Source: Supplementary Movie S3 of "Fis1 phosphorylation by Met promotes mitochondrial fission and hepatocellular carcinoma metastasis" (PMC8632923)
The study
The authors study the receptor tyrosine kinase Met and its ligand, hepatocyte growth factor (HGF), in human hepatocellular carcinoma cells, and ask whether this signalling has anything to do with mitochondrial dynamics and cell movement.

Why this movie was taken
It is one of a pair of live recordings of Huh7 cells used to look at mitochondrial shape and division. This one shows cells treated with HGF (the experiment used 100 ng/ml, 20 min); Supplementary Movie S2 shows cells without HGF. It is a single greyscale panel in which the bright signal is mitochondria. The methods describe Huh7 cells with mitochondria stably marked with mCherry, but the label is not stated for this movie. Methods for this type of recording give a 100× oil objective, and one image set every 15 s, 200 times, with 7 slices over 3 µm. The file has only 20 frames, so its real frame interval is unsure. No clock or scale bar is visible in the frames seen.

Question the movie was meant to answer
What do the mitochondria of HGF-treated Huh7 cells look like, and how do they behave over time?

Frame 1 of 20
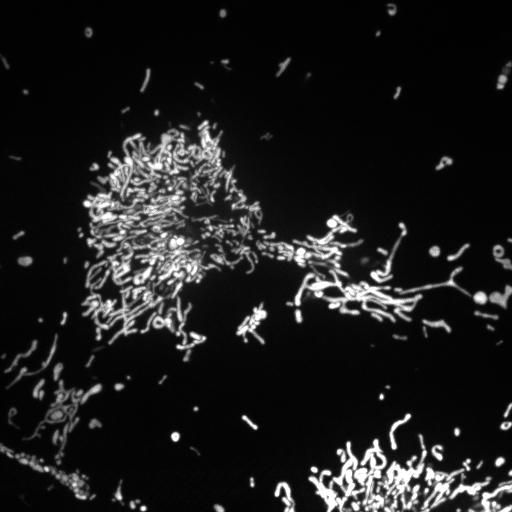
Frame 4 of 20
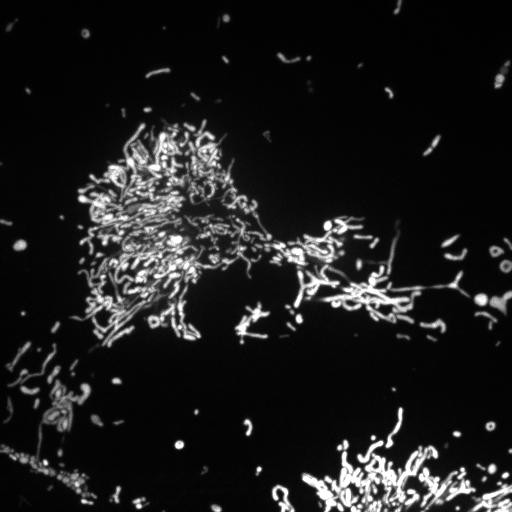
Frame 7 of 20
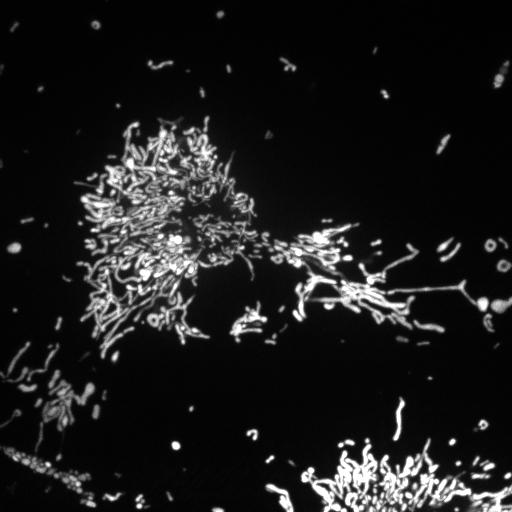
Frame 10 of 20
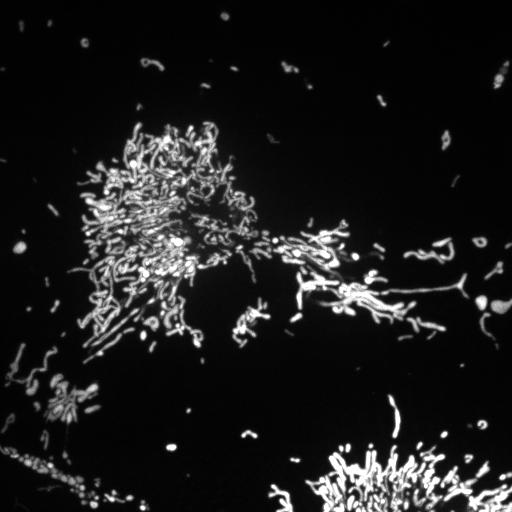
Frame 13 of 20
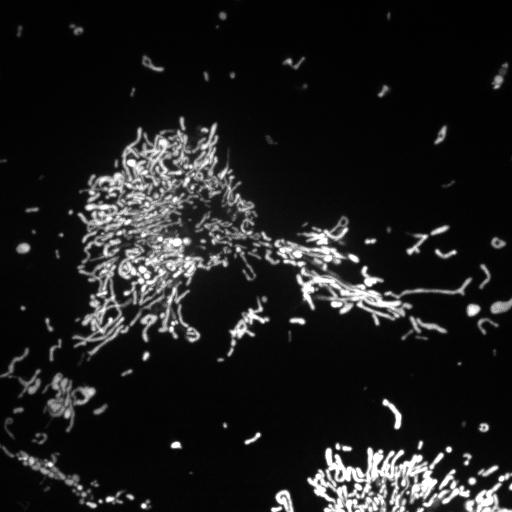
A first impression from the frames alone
A swollen mitochondrion stays put while a tubule arm points at it, then moves inward after the arm shortens. Seen: through about frame 10 the lower arm of the branched tubule ends close to the sphere, and the sphere hardly moves. From about frame 11 the arm is shorter. The sphere then shifts gradually toward the lower side of the extension and back toward the cell through frame 20, becoming a teardrop before rounding again. From about frame 15 a faint wavy tubule lies against its other side, and at frame 20 the two look like a bulb on a thread. The notes treat arm shrinkage and sphere rounding as separate events. Inference: the arm and sphere may have been tethered or joined by a thin neck, and release let another pull, perhaps through the wavy tubule, move the sphere. Alternatives are independent motion, a shared shift of ER or cytoskeleton, or a local focus change.

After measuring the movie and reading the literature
Parked round mitochondrion leaves after neighbours part
In one liver cancer cell, one bright round mitochondrion stays among three close neighbours for about ten frames and then moves steadily inward as its contacts with two of them are lost, but the movie cannot show that any neighbour held it or pulled it.

What cannot be tested comes first. The file is a projected, compressed 8-bit movie of one label, with a saturated sphere and unknown time step. It cannot show a tether, a neck or a motor, and this is one event in one HGF-treated movie.

The event itself is real. Near the tip of a Huh7 cell extension, a bright filled round mitochondrion lies close to three others: the lower arm of a Y-shaped tubule, a larger dimmer swollen body, and a thin mitochondrion beneath it. In frames 1-10 the sphere jitters without getting anywhere (net 4.6 px of an 18.2 px path). In frames 10-20 it travels 30.9 px, nearly straight, down and toward the cell. Its size and profile stay constant and regional drift is small. The large body stays put. The Y junction, however, sinks about 8 px in the same frames, and the sphere keeps about the same distance from it, so part of the descent may be shared.

The arm is shorter at frame 10 and the first large step is between frames 10 and 11. But a break at frame 9 fits almost as well, so which came first is not resolved.

Three findings weaken the tether reading. The arm had parted at frame 4 without movement and then returned, so only one of two partings was followed by a run. The large body was just as close and parts over the same frames. Before the run the sphere jitters with all its neighbours. A pull through the wavy tubule fits poorly: it was there from the start, hardly moves, and trails on the outer side.

The best reading, at about 55%, is an ordinary directed run by a parked mitochondrion that left two neighbours. Motor transport is inferred. The teardrop does not help: its far point is mostly on the rear side, turning forward only at frames 19-20. The run exceeds 24 other tracks in this movie (largest 22.0 px), though that tracker loses touching objects, and another bright body also moved 15.0 px in seven frames.

No clear second case appeared in five other movies, but these were mostly sampled. The source paper, in the text, legends and Figs 3, 5 and 6, uses the movie only for fission rates and morphology; Fig. S1f was not seen. The nearest paper opened, PMC9437119, already describes untethering that redistributes organelles, and inward transport is established. Two closer-looking papers could not be opened. What remains is one instance with an untested cause, of low interest. A blind count of sphere departures against contact loss, with matrix photobleaching, would test it.

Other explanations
1. Arm tether or thin neck, release then motion (first reader). For: arm short at f10, large step f10->11; sphere and arm tip jitter together in f1-10 (r 0.94 y, 0.68 x, 9 steps), though the tip was chosen by nearness to the sphere, so partly circular. Against: of 2 partings (f4, f10) only 1 was followed by a run; the large body (r_y 0.78), thin mitochondrion (0.66) and junction (0.59) jitter with the sphere too; the large body parts at the same time; arm closeness did not predict the next step in f1-9 (r -0.48, 9 steps). About 12%.
2. Hold by the large swollen body or by several neighbours. For: saddle 56-79 until f8, lost f9-11. Against: 1 event, no visible neck. About 10%.
3. Local shared shift of ER, cytoplasm or cytoskeleton. For: shared vertical jitter in f1-10; junction moves about 8 px down in f10-20 and its distance to the sphere is kept. Against: large body stays, and about 26 of 31 px remains after subtracting the junction. About 15%.
4. Pull through the wavy tubule. For: contact is strongest in f16-18. Against: its centroid hardly moves ((323,485) at f10, (326,480) at f20) and it trails on the outer side. About 4%.
5. Focus change, whole-field drift or file artefact. Against: constant profile, small regional shifts. About 2%.
The rest is unassigned.

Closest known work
Nearest opened: PMC9437119 (Wong 2022, passages read). Same: untethering events redistribute organelle networks; its discussion attributes inter-mitochondrial untethering to Drp1 and gives Fis1 a role. Differs: its own data are on lysosomes. What is left as new: only this single instance with a swollen mitochondrion, no new principle.
PMC9626967 (review, passages read): transient kiss-and-run fusion and dynein-driven inward transport are established.
PMC3359327 (passages read): fusion-fission pairs in HeLa and MEF at 15 s; brief meetings, no parked-then-moving spheres in the passages read.
PMC10998583 (passages read): tail-autotomy fission, a tubule pulled from a bulky body then cut; here the tubule is a separate object from the start.
PMC7478960 (abstract only): KIF5B-driven tubulation.
PMC6726396 (Wong 2019, inter-mitochondrial contact fate and motility): not in the open collection, unread; by its title probably the closest. PMC2771091 (Liu 2009, kiss-and-run and motility): not available, unread.

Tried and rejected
Whole-field drift. Focus or brightness change. Duplicate frames. Saddle brightness as proof of a neck: blur overlap in a projected image cannot be told from continuity, so not used. Content mixing: tubule mean stays 90-97 apart from 100 at f7, no transfer detected, but the sphere is saturated, so a weak test. Arm closeness as a predictor of the next step: r -0.48, 9 steps. Bright-sphere comparison in other movies: too few tracks. Teardrop direction as evidence of a front pull: claimed in my first draft, withdrawn because the outline measurement is mixed. Not run, no calls left: a blind count of how often sphere departures follow contact loss, and Fig. S1f.

